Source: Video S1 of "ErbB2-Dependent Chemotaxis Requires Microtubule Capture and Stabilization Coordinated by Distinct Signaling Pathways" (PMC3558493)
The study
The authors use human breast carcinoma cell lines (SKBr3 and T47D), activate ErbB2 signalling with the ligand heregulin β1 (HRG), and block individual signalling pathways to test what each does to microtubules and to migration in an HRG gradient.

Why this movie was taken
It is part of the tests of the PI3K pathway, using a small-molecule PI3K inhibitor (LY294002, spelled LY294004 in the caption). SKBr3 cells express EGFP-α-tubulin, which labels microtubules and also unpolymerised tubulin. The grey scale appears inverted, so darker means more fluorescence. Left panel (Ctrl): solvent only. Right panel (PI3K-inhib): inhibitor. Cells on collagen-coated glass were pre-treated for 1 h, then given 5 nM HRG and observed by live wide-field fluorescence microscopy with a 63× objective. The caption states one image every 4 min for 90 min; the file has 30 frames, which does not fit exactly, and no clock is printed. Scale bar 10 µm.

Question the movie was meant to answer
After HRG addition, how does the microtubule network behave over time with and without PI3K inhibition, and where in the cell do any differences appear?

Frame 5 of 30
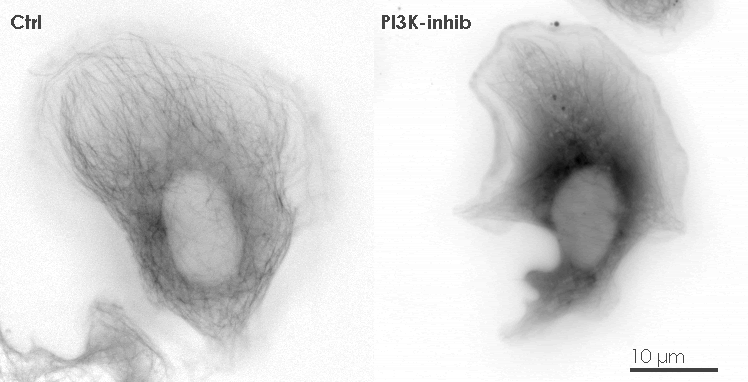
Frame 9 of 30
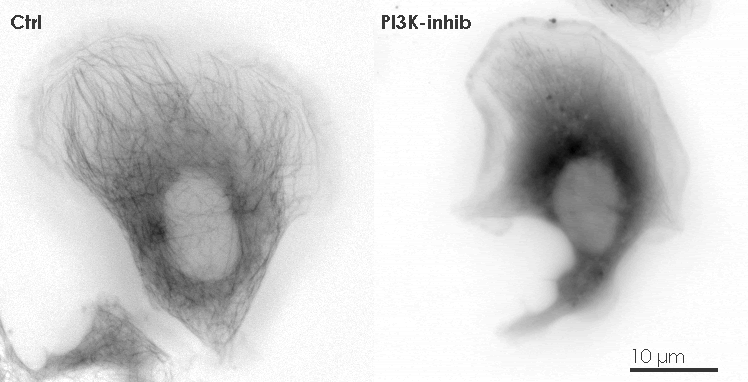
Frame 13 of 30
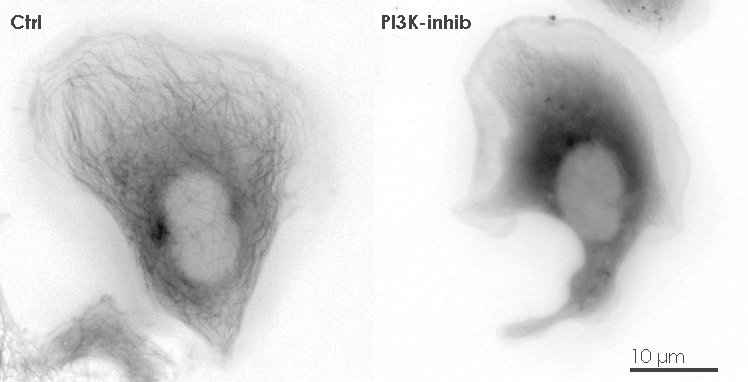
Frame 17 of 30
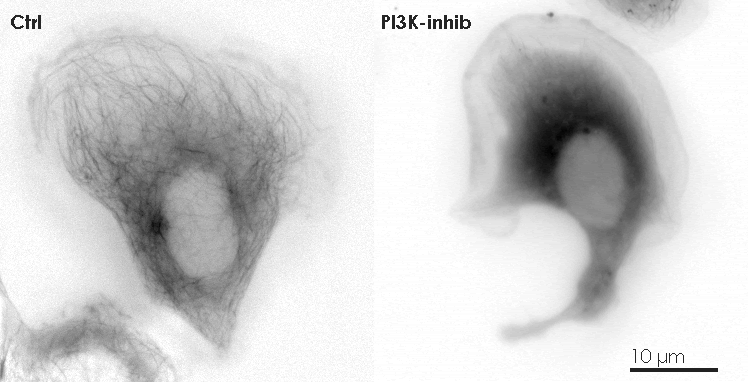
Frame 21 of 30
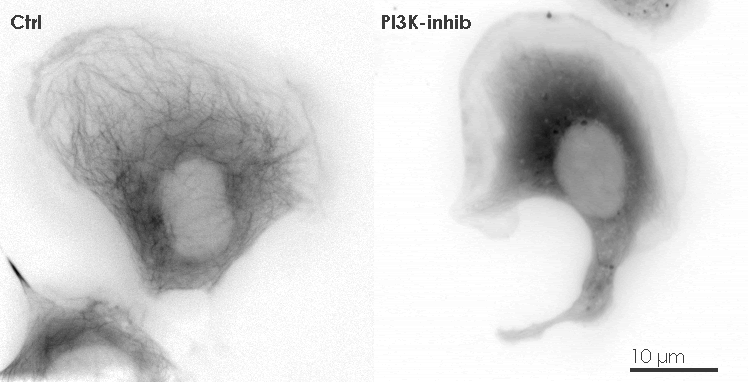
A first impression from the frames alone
The margin keeps spreading while the microtubule array stays behind, so the microtubule-poor rim widens. Seen: the pale rim broadens steadily to roughly 4-5 µm at the front and left. Resolvable filaments mostly stop at its inner border, apart from a few short ones near frame 17. In the control, filaments arc along the edge throughout. Inference: membrane protrusion under LY294002 is uncoupled from microtubule entry, so the defect would lie in capture or persistence at the edge rather than in protrusion. Established: microtubule entry into protrusions can depend on signals downstream of PI3K, such as GSK3 and plus-end proteins. Diffuse tubulin and soft focus weaken the claim of absence, and there is only one full cell.

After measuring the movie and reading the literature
Cell edge spreads while its microtubules fade
In one breast cancer cell treated with a PI3K blocker, the edge kept moving outward while visible microtubules faded, leaving a wider pale border; the authors already show this very cell and describe microtubules that first reach the edge and then fall apart.

What cannot be tested comes first. The movie holds one full treated cell, one solvent cell and part of a treated neighbour, with no actin, plus-end or phospho-Akt marker. Cause and mechanism rest on the paper, not on these pixels.

In that one treated cell (1 of 1) the pale rim does widen. At the front the edge advances from 14.7 to 17.0 µm from a fixed point and the rim grows from 2.8 to 4.9 µm. On the left flank the rim grows from 2.2-3.2 to 4.7-4.9 µm. The right flank does not widen, and one width measure showed no gain at a high threshold.

Whether an array 'stays behind' is less clear. The inner border is nearly still at the front and moves up to 2.9 µm at the left. Late in the movie, however, it bounds tubulin haze with few resolvable filaments. Filament signal falls in the rim and 5-8 µm inside alike, with no edge-first order. At the start some filaments run close to the margin. This fits loss of microtubules during continued spreading better than an intact array kept out.

Several results weaken that reading. Late signals lie at the noise floor. Filaments at 30% contrast would be nearly missed. The solvent cell's signal also drops by roughly 35-45% in fixed boxes, although its filaments remain visible and its edge-based signal does not fall. The treated neighbour keeps its filaments throughout, so the response is not seen in every treated cell. On the other side, that sharp neighbour rules out whole-field defocus, and rim brightness hardly changes while rim filaments fade.

The paper already reports the phenomenon. Its video title names microtubule disassembly. Figure 6A shows this same cell early and late. The text says microtubules are captured first and then disassemble from the periphery. Fractionation shows polymer loss, and lithium or stathmin depletion restores microtubules. Figure 8 assigns PI3K to stability, not capture. The edge-first order in that text is not resolved by my measurement. Broad lamellae without filaments also appear there after Memo, PLCγ or PKC block, so protrusion without microtubule entry is familiar.

The reader was right that protrusion continues and that persistence could fail; the capture half is not supported by the paper, though a mixed defect is not excluded. What is left as new is a rim-width measurement in one cell, which I score low.

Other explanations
1. Failure of capture or entry at the edge with an intact array behind: about 12%. For: inner border nearly still at the front; the treated neighbour keeps filaments that stop short of a pale border from frame 1; active GSK3 or DN-PAK1 alone gives non-captured microtubules (Fig. 7G). Against: filaments near the edge at the start, fading also 5-8 µm inside, biochemical polymer loss. The 'persistence' half of the reader's inference fits the best explanation.
2. Optics: thickening, defocus and haze hide filaments, about 8% as whole cause and probably contributing. For: body intensity at 7-10 µm rises 117 to 161-170, brightness step at frames 13-14 and pale frame 20, deeper bands could be fading through haze, solvent cell also drops. Against: rim intensity at 0.8-3 µm hardly changes (37-45 to 31-33) while its line signal falls about three-fold at 1.8-3 µm; neighbour stays sharp.
3. Ordinary lamella growth: may explain rim width alone, as the solvent cell also begins with a pale border; it does not explain fading filaments.

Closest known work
Nearest: PMC3558493 (source, opened). Same cell, same peripheral microtubule loss, attributed to instability through GSK3 and stathmin; it also shows protruded lamellae without microtubules after Memo, PLCγ or PKC block. Left as new: only the measured rim widening in one cell. PMC3404095 (opened, passages): U2-OS, Rac1-Pak1-stathmin and GSK3-CLASP control of leading-edge microtubules; no PI3K-inhibitor rim in the passages. PMC3180068 (opened, passages): MDA-MB-231 with IGF-I, Pak1-stathmin and WAVE2 transport; lists PI3K and stathmin as required for lamellipodia, unlike the spreading here. PMC6380067 (abstract opening only): PI3K/stathmin microtubule disruption in hypoxic endothelium; no rim mentioned. PMC4029798 (abstract opening only): PI3K in Rac1-driven lamellipodia; microtubules not mentioned there.

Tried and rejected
Stage drift. Single-ray edges that jumped between borders, replaced by rows and a clean front sector. Sector tracing at the concave left flank, at the label and at the soft control edge: not used for widths. Edge-first emptying: tested, not supported (half-fall frames 11, 11, 15, 9), so dropped from the novel case. Whole-field defocus or bleaching: neighbour stays sharp. The neighbour as proof of a capture defect: too little is in view. Times left in frames because file and caption disagree. Not runnable: EB1 or TIRF, actin label, washout, phospho-Akt, replicate cells.

